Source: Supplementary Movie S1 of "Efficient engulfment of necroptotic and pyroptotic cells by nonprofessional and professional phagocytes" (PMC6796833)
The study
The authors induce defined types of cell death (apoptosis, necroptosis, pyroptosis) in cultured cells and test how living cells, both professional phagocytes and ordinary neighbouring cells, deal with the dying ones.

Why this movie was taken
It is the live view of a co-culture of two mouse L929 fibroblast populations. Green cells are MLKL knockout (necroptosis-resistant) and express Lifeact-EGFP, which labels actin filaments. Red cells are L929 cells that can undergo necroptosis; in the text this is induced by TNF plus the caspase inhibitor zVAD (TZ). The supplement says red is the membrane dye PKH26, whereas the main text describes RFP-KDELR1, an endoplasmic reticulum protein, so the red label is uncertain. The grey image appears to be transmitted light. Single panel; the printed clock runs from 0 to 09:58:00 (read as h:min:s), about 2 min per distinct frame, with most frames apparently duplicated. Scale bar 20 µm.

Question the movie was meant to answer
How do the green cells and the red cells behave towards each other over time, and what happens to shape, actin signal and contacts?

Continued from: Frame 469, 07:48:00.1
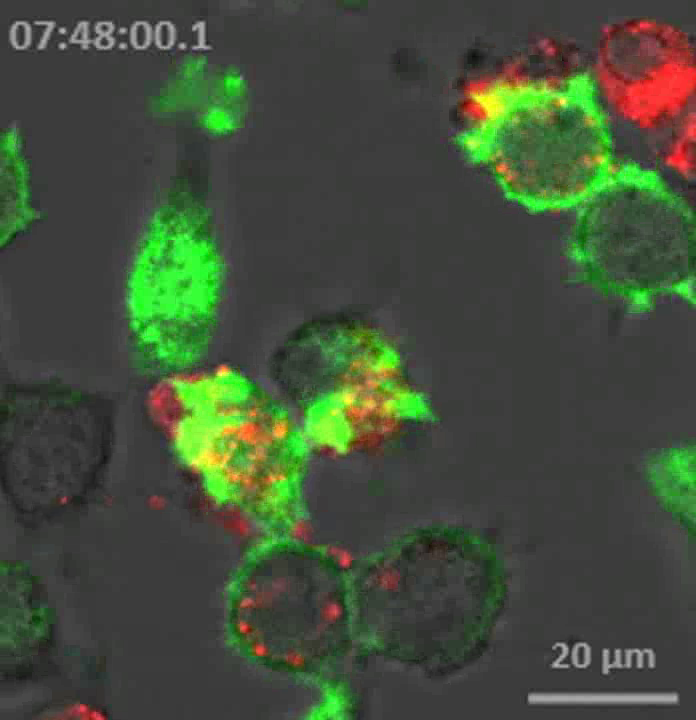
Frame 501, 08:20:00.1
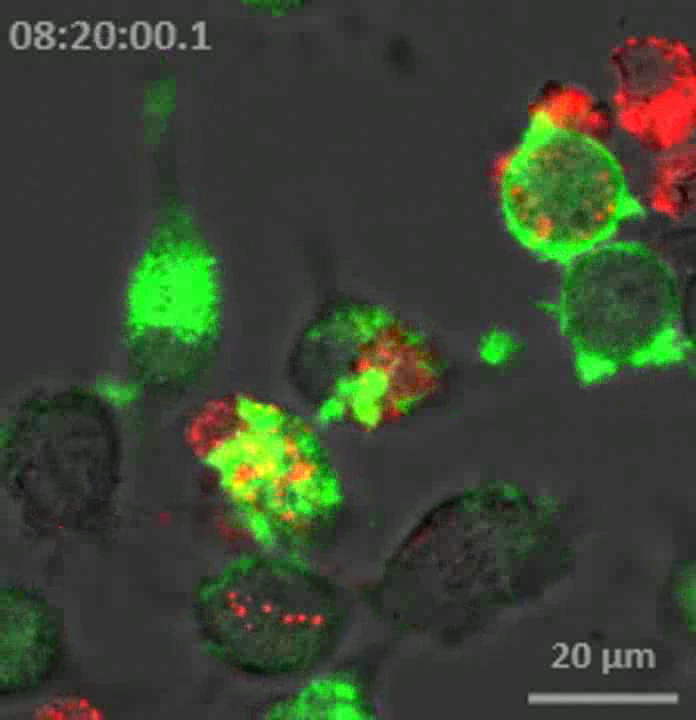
The Lifeact cells now seem to be processing cargo as much as capturing it. The rounded lower cell's labelled specks leave its periphery by 07:53 and later form a chain across its middle while its cortical actin weakens. Inward transport of phagosomes along microtubules could explain this, though the cell also flattens, which could rearrange them. Its partner elongates and separates by 08:20.

The upper Lifeact cell drives a large actin protrusion alongside its remnant at 08:15, but withdraws to a small contact by 08:20. The compact labelled material stays outside, so this looks like a failed or incomplete cup; its internal puncta persist.

The triangular cell confines actin increasingly to one side, leaving much of its load actin-poor, as maturing phagosomes would be, although brief edge protrusions continue. The central cell makes a transient actin foot at 07:59 and its inner label looks clumpier, perhaps from phagosome fusion; a rounded labelled lobe remains uncovered.

The left spindle again shifts actin into its front half without prey.

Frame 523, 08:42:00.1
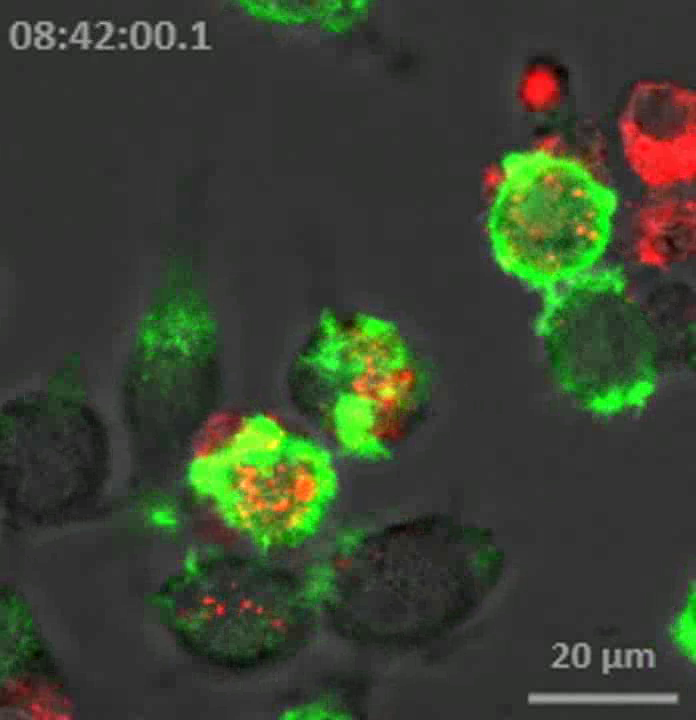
The central Lifeact cell increasingly separates captured cargo from active actin. Its labelled puncta collect in an actin-poorer middle, while F-actin thickens around the edge and rebuilds along the still-exposed labelled lobe from about 08:35. This fits internalised phagosomes shedding actin while new protrusions handle the remaining corpse.

The upper cell shifts actin toward its Lifeact neighbour at 08:27-08:31, then back to its remnant side by 08:35. Much of that remnant's label leaves the contact without matching gain inside, and a bright ball stands clear by 08:42; detachment or refocusing could explain this. Puncta around its nucleus persist, so partial uptake still fits better than whole-corpse engulfment.

The triangular cell rounds and enlarges its actin patch, with actin again on both sides of its load, so the one-sided arrangement I described was temporary. The lower cell keeps its central specks, and its partner rejoins it with actin at their contact. The corpse-free left spindle retracts its process by 08:31, and its actin then dims.

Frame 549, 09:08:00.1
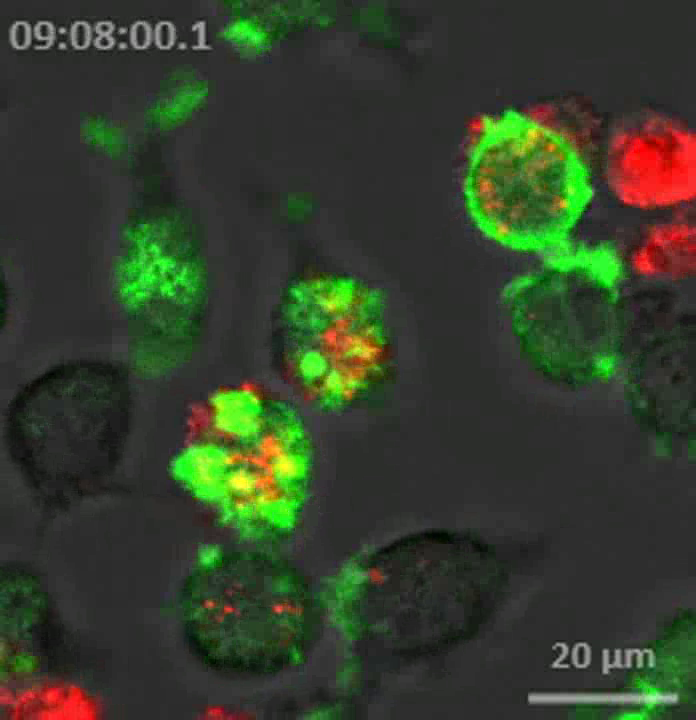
The upper Lifeact cell makes another attempt on the labelled ball, and again does not visibly swallow it. The ball reaches the cell by 08:47, so its separation was temporary. A hooked actin protrusion then holds one side as the ball flattens, but by 08:59 its label fades to a dull remnant and the protrusion shrinks to a knob. Internal puncta show no clear matching gain, so dispersal or defocus fits better than uptake. Actin wedges then rise toward other labelled material by 09:04 and recede, suggesting repeated probing.

The central cell's nearly continuous actin rim breaks into large separate patches by 08:59, some overlapping label. Several cups or ruffles acting at once could explain this; the outer lobe stays uncovered.

The triangular cell condenses its actin patch into a compact, persistent ball beside its cargo, of uncertain function.

The lower cell keeps its specks. The corpse-free left spindle regrows its process from 08:51 and has two actin-rich tips by 09:08, again suggesting competing fronts.

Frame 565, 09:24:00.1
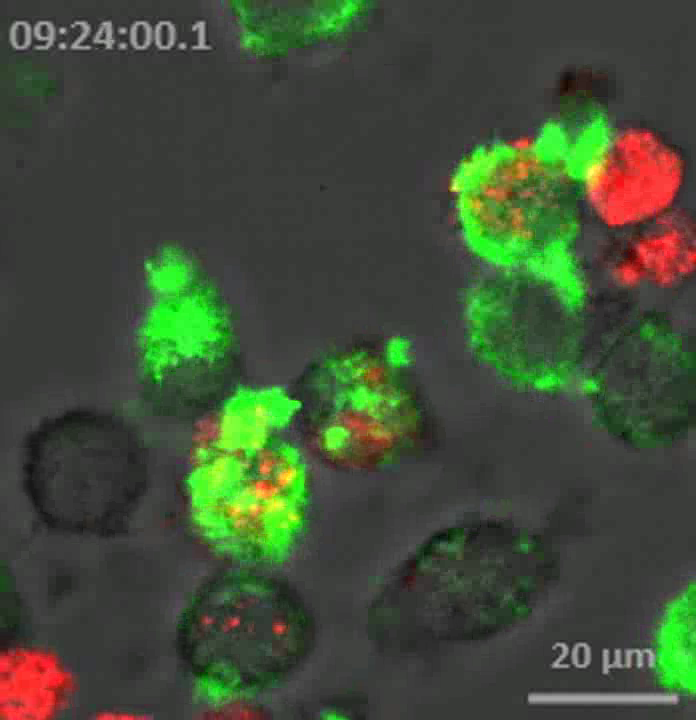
The upper Lifeact cell re-aims its actin, this time at the large, heavily labelled cell next to it. Its even cortical ring thickens into a broad cap by 09:16. From about 09:19, actin-rich lobes extend toward the rounded labelled neighbour, reaching it by about 09:21 with only a narrow overlap that is still there at 09:24. The ring thins on the near side, perhaps because a limited pool of actin or Rac activity is redeployed. This is contact, not a closed cup, and the internal puncta show no clear gain. The dull remnant now lies beyond the lobes, still outside.

The central cell's separate patches merge by about 09:16, then a large protrusion rises beside the uncovered lobe, again without enclosing it. The triangular cell keeps its compact actin ball while brief protrusions move around its edge and its tail disappears, so only part of its actin is turning over visibly.

The lower cell keeps its central specks, while its partner loses its actin-rich contact by 09:19. The corpse-free left spindle withdraws both tips and gathers actin in its body, though focus may add to the brightening.

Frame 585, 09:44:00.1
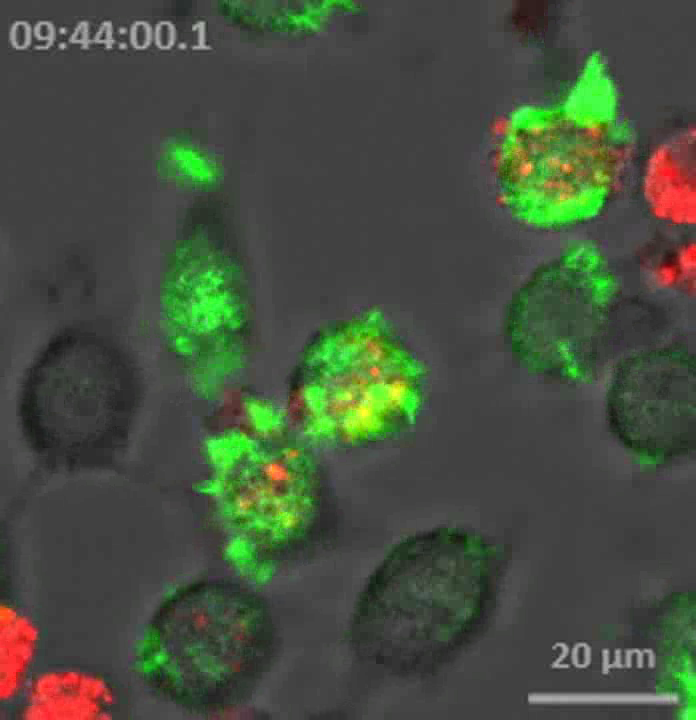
The upper Lifeact cell abandons its large labelled neighbour and re-polarises, so the contact was a probe rather than the start of engulfment. Its lobes fuse into one wedge against the neighbour at 09:27, but by 09:31 they have withdrawn and actin fills the bridge to the Lifeact cell below. That bridge collapses by 09:34. A new cap then grows on the opposite side and becomes a pointed protrusion as the cell pulls free by 09:44, as expected if Rac-driven fronts compete while the rear contracts. Perinuclear puncta stay aboard; the dull remnant remains outside.

The central cell's big protrusion stretches toward the triangular cell at 09:31, then breaks into small patches, leaving a dull labelled lobe exposed. Its inner cargo remains clumped.

The triangular cell loses its compact actin ball, so that structure was not as stable as I thought; by 09:41 actin patches spread across its load. This could be renewed actin around phagosomes, or cortex overlying them.

The corpse-free left spindle extends a thin process with an actin-rich tip again.

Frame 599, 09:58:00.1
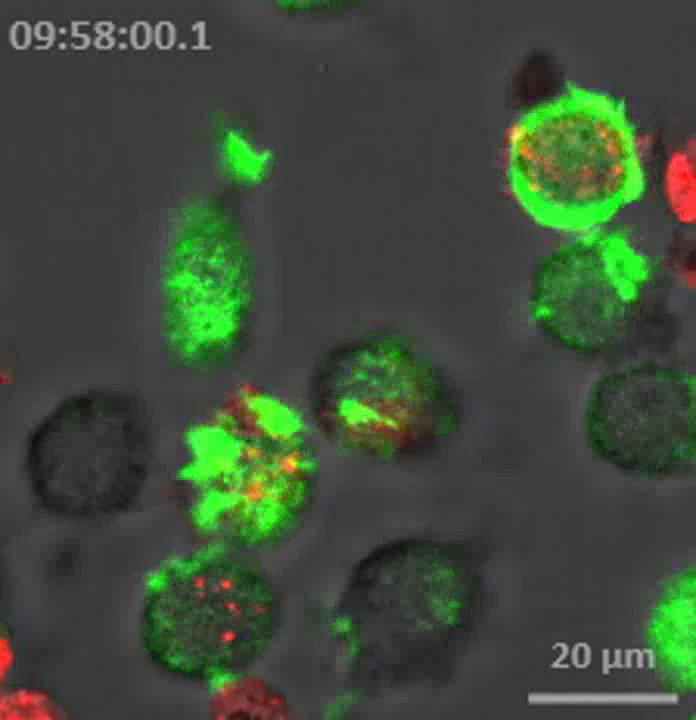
By the end of the movie, the MLKL-deficient Lifeact cells are still motile and carrying necroptotic cargo, though whole-corpse engulfment is never clearly shown. The upper cell loses its pointed front by 09:49 and spreads F-actin into a thick, nearly even cortical ring by 09:56, as expected if its polarity collapses. Its labelled puncta stay inside that ring. Its Lifeact neighbour builds a broad actin front facing it and the nearby debris, then condenses this into one plate on the debris side. The pair almost touch again by 09:58, but no uptake is visible.

The central cell's actin bridges to the triangular cell until about 09:51, then withdraws into large patches, two flanking its labelled lobe, which remains partly exposed. The triangular cell dims to one actin streak and its label pales; its darker outline suggests it left the focal plane, so this does not show digestion.

The lower cell keeps its central puncta and puts a small actin contact on a new labelled body. The corpse-free left spindle loses and re-forms its tip, so ruffling alone does not prove corpse sensing.

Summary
In necroptosis, activated MLKL permeabilises the plasma membrane. MLKL-deficient Lifeact neighbours should survive, and here they stay intact while their F-actin reshapes contacts with the dying cells. Deaths are staggered. An upper-right labelled cell is ballooned by 01:23 and has lost its envelope by 01:36; others round and swell from about 01:47, one losing its envelope by 02:15 and the large sphere by about 02:26. They leave condensed nuclei and compacted label.

The triangular Lifeact cell touches the sphere before it collapses, holds the corpse with an actin wedge, spreads over it by 03:51 and forms a compact oval with it by 05:38. The central cell turns to the first of two lower-left corpses from 04:36; by 05:31 that corpse is reduced to shreds between it and the rounded cell. It then contacts, loses and regains what is probably the second. By 08:42 its cargo sits in an actin-poorer middle, as expected of phagosomes that shed actin. The upper cell gains puncta from about 03:41 but later probes repeatedly with little visible gain. At 09:58 several Lifeact cells still carry labelled material. Corpse-free cells also ruffle throughout.

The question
The movie answers partly. Necroptosis-competent cells swell, rupture and become fragmented corpses, while Lifeact neighbours make lasting actin-rich contacts and very probably take up labelled material. The best evidence is the wedge at 02:48, the combined oval at 05:38, and the cargo within actin outlines at 08:42 and 09:58. Uptake looks largely piecemeal, with corpses pulled between neighbours; a companion movie of the same co-culture also shows a corpse stretched between Lifeact cells. No single cup visibly closes around a whole corpse. Loaded cells become rounder, but so do some unloaded ones, so cargo need not be the cause. Lifeact signal also brightens several-fold in the corpse-free left spindle, so brighter actin late on is not by itself a response to corpses. One focal plane cannot separate internal from overlying material, faint specks were present in one Lifeact cell at the start, and without controls the movie cannot show that necroptosis triggers the response or which signal is recognised.

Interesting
1. Lifeact cells place actin against swollen cells before their envelopes are lost: beside the upper-right cell from about 01:28 and on the large sphere from about 02:06. In L929 cells, phosphatidylserine is exposed before membrane integrity is lost in necroptosis (PMC5501695), which might attract neighbours early. But the triangular cell also touched the sphere's precursor at 01:09 and 01:34, before it swelled, and the left spindle lies against a corpse lobe without building actin there, so chance contact could explain it. Timing is fairly clear, cause is uncertain. Test with annexin V and a membrane-impermeant dye, with phosphatidylserine masked.

2. The rounded lower cell carries puncta for most of seven hours. The early pair blurs out around 03:27-03:47 and numbers later rise, so they are not one cohort; the later puncta move from about 7 to 4 µm from the cell centre between 07:48 and 07:59. This could mean slow fibroblast digestion with continued uptake, or simply a degradation-resistant label, and the cell's flattening may account for the shift. Internalisation is less sure than carriage. Test with confocal stacks, LAMP1, a pH-sensitive cargo reporter and bafilomycin.

3. Heavily loaded cells build large actin patches, and the central cell's front-switching at 04:36-04:43 suggests competition for a limited pool of actin regulators. The corpse-free left spindle also switches fronts, so a link to cargo is a guess. Test with a Rac activity reporter, local Rac photoactivation and actin measurements against cargo load, with corpse-free controls.

